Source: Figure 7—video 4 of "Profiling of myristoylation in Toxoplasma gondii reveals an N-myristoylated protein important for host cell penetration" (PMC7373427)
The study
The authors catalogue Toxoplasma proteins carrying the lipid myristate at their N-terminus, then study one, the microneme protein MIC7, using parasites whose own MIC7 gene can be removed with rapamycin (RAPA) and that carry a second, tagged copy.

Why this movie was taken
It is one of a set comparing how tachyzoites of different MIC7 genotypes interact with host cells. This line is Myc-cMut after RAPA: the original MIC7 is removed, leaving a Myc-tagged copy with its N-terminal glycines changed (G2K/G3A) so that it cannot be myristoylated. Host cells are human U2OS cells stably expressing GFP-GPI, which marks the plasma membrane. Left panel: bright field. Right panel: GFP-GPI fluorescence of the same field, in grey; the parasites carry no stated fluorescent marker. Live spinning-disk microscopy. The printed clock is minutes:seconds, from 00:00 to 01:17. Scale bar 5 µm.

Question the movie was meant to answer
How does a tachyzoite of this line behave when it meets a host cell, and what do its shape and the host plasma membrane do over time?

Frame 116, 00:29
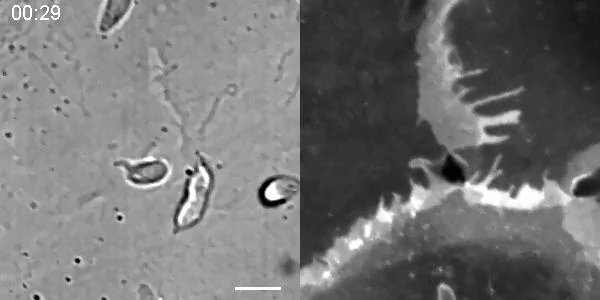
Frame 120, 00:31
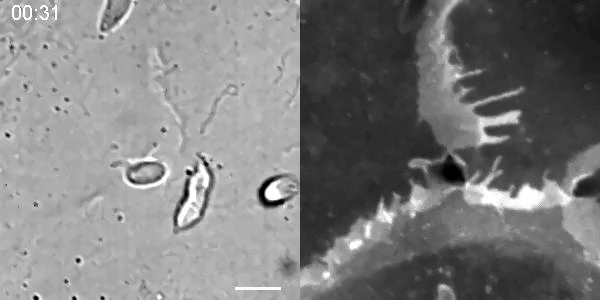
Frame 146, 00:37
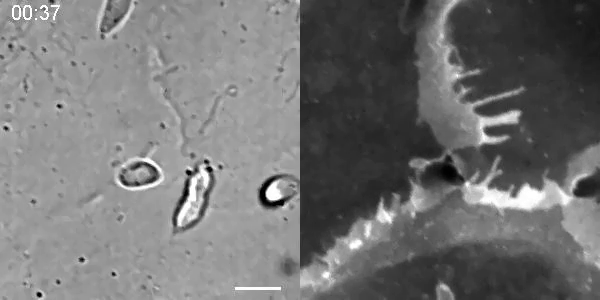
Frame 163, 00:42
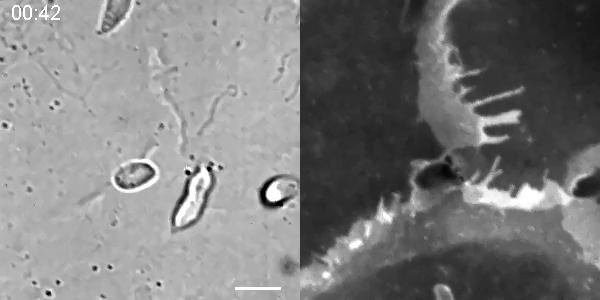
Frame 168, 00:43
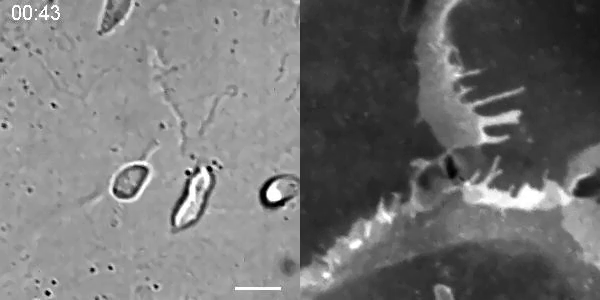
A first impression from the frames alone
GFP-GPI clearing spreads for about ten seconds after the body arrives and takes the parasite's outline. Seen: the oval is in place by about 00:29-00:31, yet the dark area keeps growing to 00:42. It starts as a black core at the old gap with a graded grey zone beside it and becomes a smooth-edged oval bordered by the filopodium and lamella. Inference: a lag and a grading argue against simple shading by the parasite, which should be immediate. They suggest membrane slowly peeled from the glass, pushed ahead or lifted out of the plane. It could be the base of an incomplete pocket. The parasite creeps about 1.2 µm in the same direction, so part of the spread is just movement of its footprint.

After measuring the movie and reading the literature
Parasite body temporarily displaces host cell membrane signal
In one filmed event, a mutant Toxoplasma parasite settled at a host cell's edge and the cell's membrane glow beneath it faded over about six seconds, starting at a bare gap, then came back within two to three seconds when the parasite changed shape and shifted, even where it still covered the cell.

What cannot be tested comes first. There is one optical plane, one event and one parasite of this genotype, so neither the direction of membrane movement nor any link to myristoylation can be decided.

A tachyzoite carrying only unmyristoylatable MIC7 rounds up at a host cell edge beside a bare gap. The first reader saw the dark GFP-GPI area spread for ten seconds after arrival and suggested peeling or lifting.

A delay is there in this event (1 of 1), but shorter. Each lamella pixel was normalised to its own earlier value and an untouched lamella. Signal was undimmed at 00:27, near half at 00:31 and flat from about 00:34. It fell first beside the gap and later farther away, at all three mask erosions. Afterwards the dark zone mainly moves with the creeping body. A field-wide focus or height step at f116-120 adds about 6 points of apparent dimming. Rounding of the body makes cover times uncertain by one or two exposures.

A re-check changed my account of recovery. When the oval became a crescent and shifted at 00:43, signal rose not only where the parasite left but also where it still lay: 0.34 to 0.75 in two exposures, n=26 pixels. The crescent then covers more lamella with much less dimming, 0.65-0.69 against 0.35 under the oval. Cover alone therefore does not set the signal. This counts against shading and against signal returning only on uncovering; I infer that posture or height of the body matters. 

Shading is further opposed by a settled parasite in video 2 that leaves GFP unchanged. The upright neighbour is mostly but not wholly supportive, and a parasite at the right border is ambiguous. Lasting loss is disfavoured because total signal in a wide box returns to 0.997, although lamella at the final resting site stays at 0.60-0.64. Sideways pushing is not excluded, but the rim dims instead of brightening.

Of three other movies, one, a successful entry (video 3), has a rimmed dark hole; video 1 has a ring without one, and none shows the delay. 

The paper already describes local invagination, deformation and disengagement, and prints this cell. The nearest earlier work describes a reversible host membrane invagination in aborted toxofilin-mutant entry. What is left is timing, gap-first order and recovery under the body in one event: an ordinary mechanical detail of a known kind.

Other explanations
1. Simple shading, about 3%. For: outline resembles the body; a third stationary parasite at the right border lies beside or over a black GFP area, ambiguous. Against: delay (1 of 1 event); no dimming under a settled parasite in video 2 (in/ring 0.98-1.03); signal returns under still-covered pixels. The neighbouring upright parasite is a mixed control: lamella beneath it is 181-248 at y190-202, but at y205 it is 186 against 246 on its right.

2. Pure footprint motion without delay, about 8%. For: after f133 the zone mainly translates; timing uncertainty. Against: continuously covered pixels decline over about 5 exposures with a gradient from the gap.

3. Focus or height change of the whole field or lamella, about 8%. For: real step at f116-120; wider local dimming outside the body (rim lamella 0.95 to 0.79). Against: the field step is 6 points versus about 65% under the oval. A local height change would be a form of the preferred reading.

4. Lasting membrane loss or bleaching, about 4%. For: lamella at the final site stays at 0.60-0.64. Against: most signal under the oval returns.

5. In-plane pushing only, about 9%. For: filopodium and strand move around the oval. Against: rim lamella dims instead of brightening. Not excluded.

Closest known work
Nearest: PMC4316648 (opened, passages). Toxofilin-deficient tachyzoites begin entry into HeLa cells with a MyrPalm-GFP membrane marker, then disengage within minutes as the invagination resorbs. Same: reversible host membrane fold in aborted entry. Differs: different mutant and cell; rotation out of the fold; no body footprint timing at a bare gap in the passages read. 
PMC7373427 (source, opened): same cell; invagination and deformation reported, no timing. 
PMC5101828 (opened, passages): MyoA-deficient tachyzoites and host protrusions, compression and blebbing in failed entry. Differs: active ruffles, not a spreading dark zone. 
Left as new: only the timing, gap-first order and recovery under the body, in one event.

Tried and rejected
My first version said membrane signal returns once the parasite moves off; rejected, because pixels still covered recover as well. First control boxes and a clipped mask were discarded and redone. First-cover times from the whole mask included the halo, so erosions of 2, 4, 6 px were compared. The dark-body/bright-halo look was rejected as proof of depth, because a parasite in video 2 has it without disturbing GFP. Video 3 minima before f77 are unusable (search-box corner). 'Video 1 interior against surroundings' was only a box percentile (2nd percentile 36-39 throughout) over an already dim cell, so it weakly tests a hole. Literature searches on parasites under adherent cells gave no direct match among the titles and abstracts returned.

